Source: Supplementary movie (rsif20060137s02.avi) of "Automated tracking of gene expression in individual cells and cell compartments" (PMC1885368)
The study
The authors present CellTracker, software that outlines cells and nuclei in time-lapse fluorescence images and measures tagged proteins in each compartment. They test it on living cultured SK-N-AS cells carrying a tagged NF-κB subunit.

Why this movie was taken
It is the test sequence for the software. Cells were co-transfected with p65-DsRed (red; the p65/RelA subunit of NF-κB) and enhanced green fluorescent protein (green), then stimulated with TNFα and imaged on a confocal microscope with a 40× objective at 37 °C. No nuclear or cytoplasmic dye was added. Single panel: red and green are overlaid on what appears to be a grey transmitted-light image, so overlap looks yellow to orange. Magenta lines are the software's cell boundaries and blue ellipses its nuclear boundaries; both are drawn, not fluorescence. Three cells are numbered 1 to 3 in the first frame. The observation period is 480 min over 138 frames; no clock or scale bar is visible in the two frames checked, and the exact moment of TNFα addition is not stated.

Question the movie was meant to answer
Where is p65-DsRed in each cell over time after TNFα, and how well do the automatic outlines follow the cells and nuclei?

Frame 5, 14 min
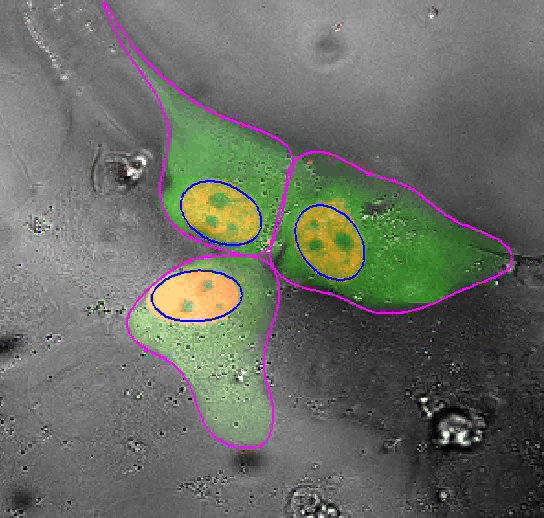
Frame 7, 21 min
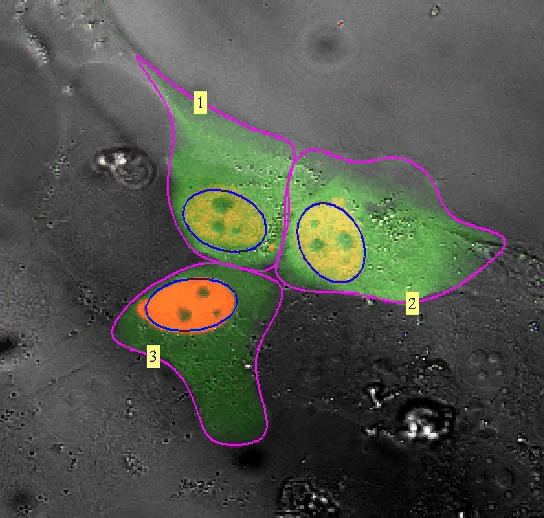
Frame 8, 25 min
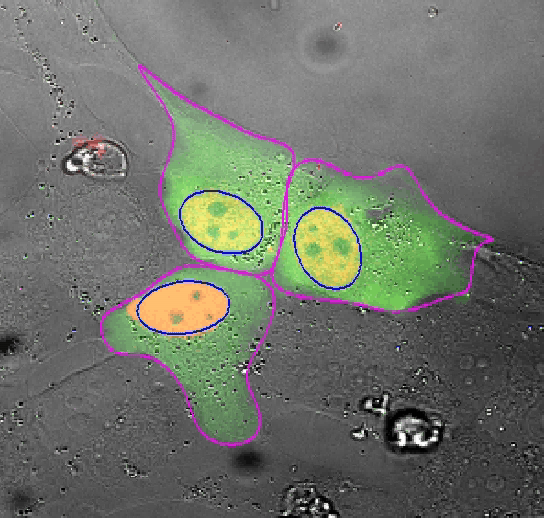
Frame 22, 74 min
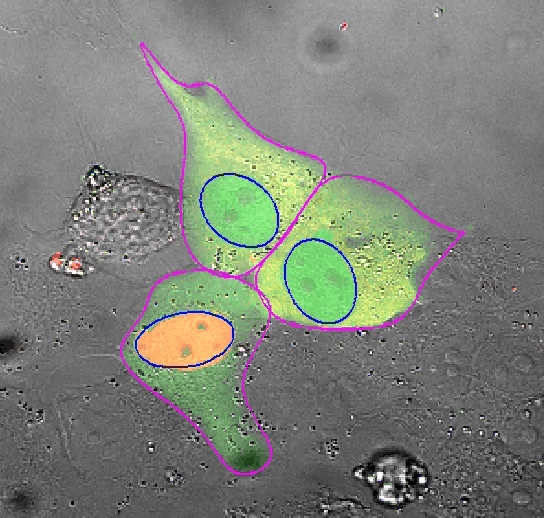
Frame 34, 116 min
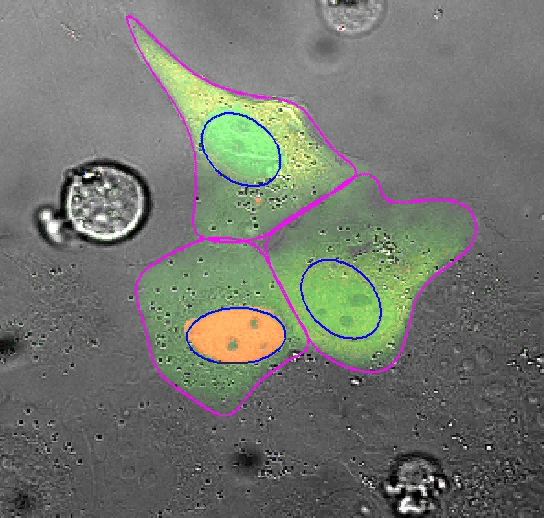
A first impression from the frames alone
One cell keeps p65 in its nucleus for nearly eight hours while two touching neighbours export it and keep pulsing. Seen: all three cells import p65-DsRed by 14 min. Cells 1 and 2 clear it by 42 to 46 min, but cell 3's nucleus is still heavily loaded at 480 min. Known: new IκBα normally exports p65. Inference: cell 3 has crossed into a persistent state in which p65 exceeds IκBα supply, or its IκBα synthesis or export has failed. Its p65 stayed cytoplasmic before stimulation, so resting retention worked and only the recovery failed. Display saturation hides any small nuclear pulses on top of the high level.

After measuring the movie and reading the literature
One cell keeps p65 nuclear while neighbours oscillate
After TNFα, two touching cells send the inflammation factor p65 out of the nucleus within about 45 minutes and then pulse weakly, while one neighbour, which began with more p65, keeps its nucleus loaded to the end of the movie and slowly refills its cytoplasm.

The observation holds, but its cause cannot be tested here: there is one retaining cell, no IκBα label, no raw data and no second movie.

After TNFα all three numbered cells move p65 from cytoplasm to nucleus. Two of three reverse this by about 45 min and later make small pulses. One of three does not: cell 3's nucleus is redder than its cytoplasm in 134 of 134 frames from frame 5. The paper's Fig. 3 shows this in three stills; its text leaves cell 3 out of the plots because of saturation and does not discuss it.

Saturation is severe: 76-94% of cell 3's nuclear pixels are at the display ceiling from frame 6 on. That cannot create retention, since it lowers the ratio, but it hides pulses. The unclipped cytoplasm serves instead. In the two neighbours it mirrors the nucleus, about 0.3 units for each nuclear unit in the first export. In cell 3 it stays flat within about 2 units from 45 to 200 min. Adding artificial pulses shows what this can exclude: 20% nuclear pulses would be found in 84-100% of trials, 5% pulses mostly not. So full-size pulses like the neighbours' are excluded early; small ones, and later ones, are not.

The same readout narrows the first reader's "persistent state". Cell 3's cytoplasm refills from 6-8 units to 50-60, and N:C falls from about 17-27 or more to about 2. How much is export, new protein or shrinkage is unknown.

Cell 3 started with about 1.65 times its neighbours' cytoplasmic red. A p65 pool too large for the IκBα supply is plausible (0.5), not shown. Against it, a fourth cell, redder overall than cell 1 (18 of 19 frames) and cell 2 (28 of 28), has N:C below 1 in 42 of 45 frames. It is about as red as cell 3 (11 of 20 frames higher, cell 3 underestimated), is usually cut by the picture edge, and its early response is unseen. It weakens the load reading without deciding it. Published work in this line found amplitude only weakly tied to p65 level, and damping by high NF-κB was modelled but not confirmed. A cell-specific feedback difference stays open.

Sustained nuclear RELA after TNFα is already known in pancreatic cancer cells and after IκBα loss. This is a real but ordinary unplotted example. Side note: the movie appears to last about 531 min, not 480.

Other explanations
1. Cell-specific feedback defect (low IκBα synthesis, weak export, prolonged IKK activity) independent of load: 0.3. For: fourth cell, weakly; weak level dependence in print. Against: cell 3 refills its cytoplasm, so cytoplasmic retention of p65 is not absent. Not separable here.
2. Aggregated or tightly bound fusion protein in cell 3's nucleus (DsRed is oligomeric; established knowledge): 0.1. For: slow return. Against: smooth, nucleolus-excluding signal; same construct exports in 2 of 2 neighbours.
3. Cell-cycle phase or stress: 0.05. Phase alters the response in this line; cell 3 area falls from about 17,000-19,000 to about 9,000 px late. Untested.
4. Pulses hidden by clipping: 0.1 for small pulses (under about 20%), which the injection test cannot exclude; large regular ones before 200 min are excluded. This would change the description, not the retention, and overlaps the other explanations.
5. Artefact of clipping, drift or tracking as the cause of apparent retention: 0.02. Clipping only lowers the ratio; the outline lag at about 200-230 min does not change the sign.
The late cytoplasmic rise may be export, new synthesis, cell shrinkage or some nuclear glare; neighbours' cytoplasm also rises, so it is not proof of export.

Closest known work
Nearest: PMC11524587 (opened, passages): sustained, non-oscillatory nuclear RELA up to 10 h after TNFα in MIA PaCa2 cells, endogenous tag; authors suggest insufficient NFKBIA. Same phenotype; differs in cell line and in being common to the population.
PMC10203502 (opened, passages): SK-N-AS IκBα clones with p65-mCherry; robust oscillation, amplitude weakly related to level. Same line; no retained cell in passages read.
PMC6027537 (opened, passages; review): modelling suggested high NF-κB damps oscillations, not confirmed experimentally; transient RelA at least 100-fold brighter than knock-in. Same idea as the load reading.
PMC4869934 (opened, passages): transient RelA-dsRedxp in SK-N-AS, damped oscillation, cell-cycle effects.
PMC2747007 (opened, passages): 79% of 95 knock-in cells oscillate; non-oscillators have one peak and recover, unlike cell 3.
PMC2848210 (opened, passages): cites persistent nuclear translocation in some LPS-treated cells; stable activation by inducer and line.
PMC12334592 (opened, passages): cites prolonged nuclear NF-κB after TNF without IκBα.
LEFT AS NEW: only the description of one mixed triplet of touching SK-N-AS cells and the slow cytoplasmic refilling of the retaining cell. Nelson 2004 and the comment exchange were not openable through search.

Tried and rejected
My first bound on hidden dips (about 5%) failed an injection test and is withdrawn; the limit is about 20%. My first fourth-cell measurement chose cytoplasm by being red and nucleus by being green, which biases N:C low; repeated with a nucleus from green only, N:C is still below 1 in 42 of 45 frames, but the cell is not redder than cell 3 overall, so 'an even redder cell' is withdrawn. Cell 3's cytoplasm against nucleus correlation (+0.58, opposite in sign to the neighbours' -0.35 and -0.71) was not used as evidence: its nuclear trace is clipped and shared display dips near 322 and 410 min affect it. Flood-fill nuclei failed. Magenta-line cell masks leaked in many frames; whole-cell comparisons use only unleaked frames.

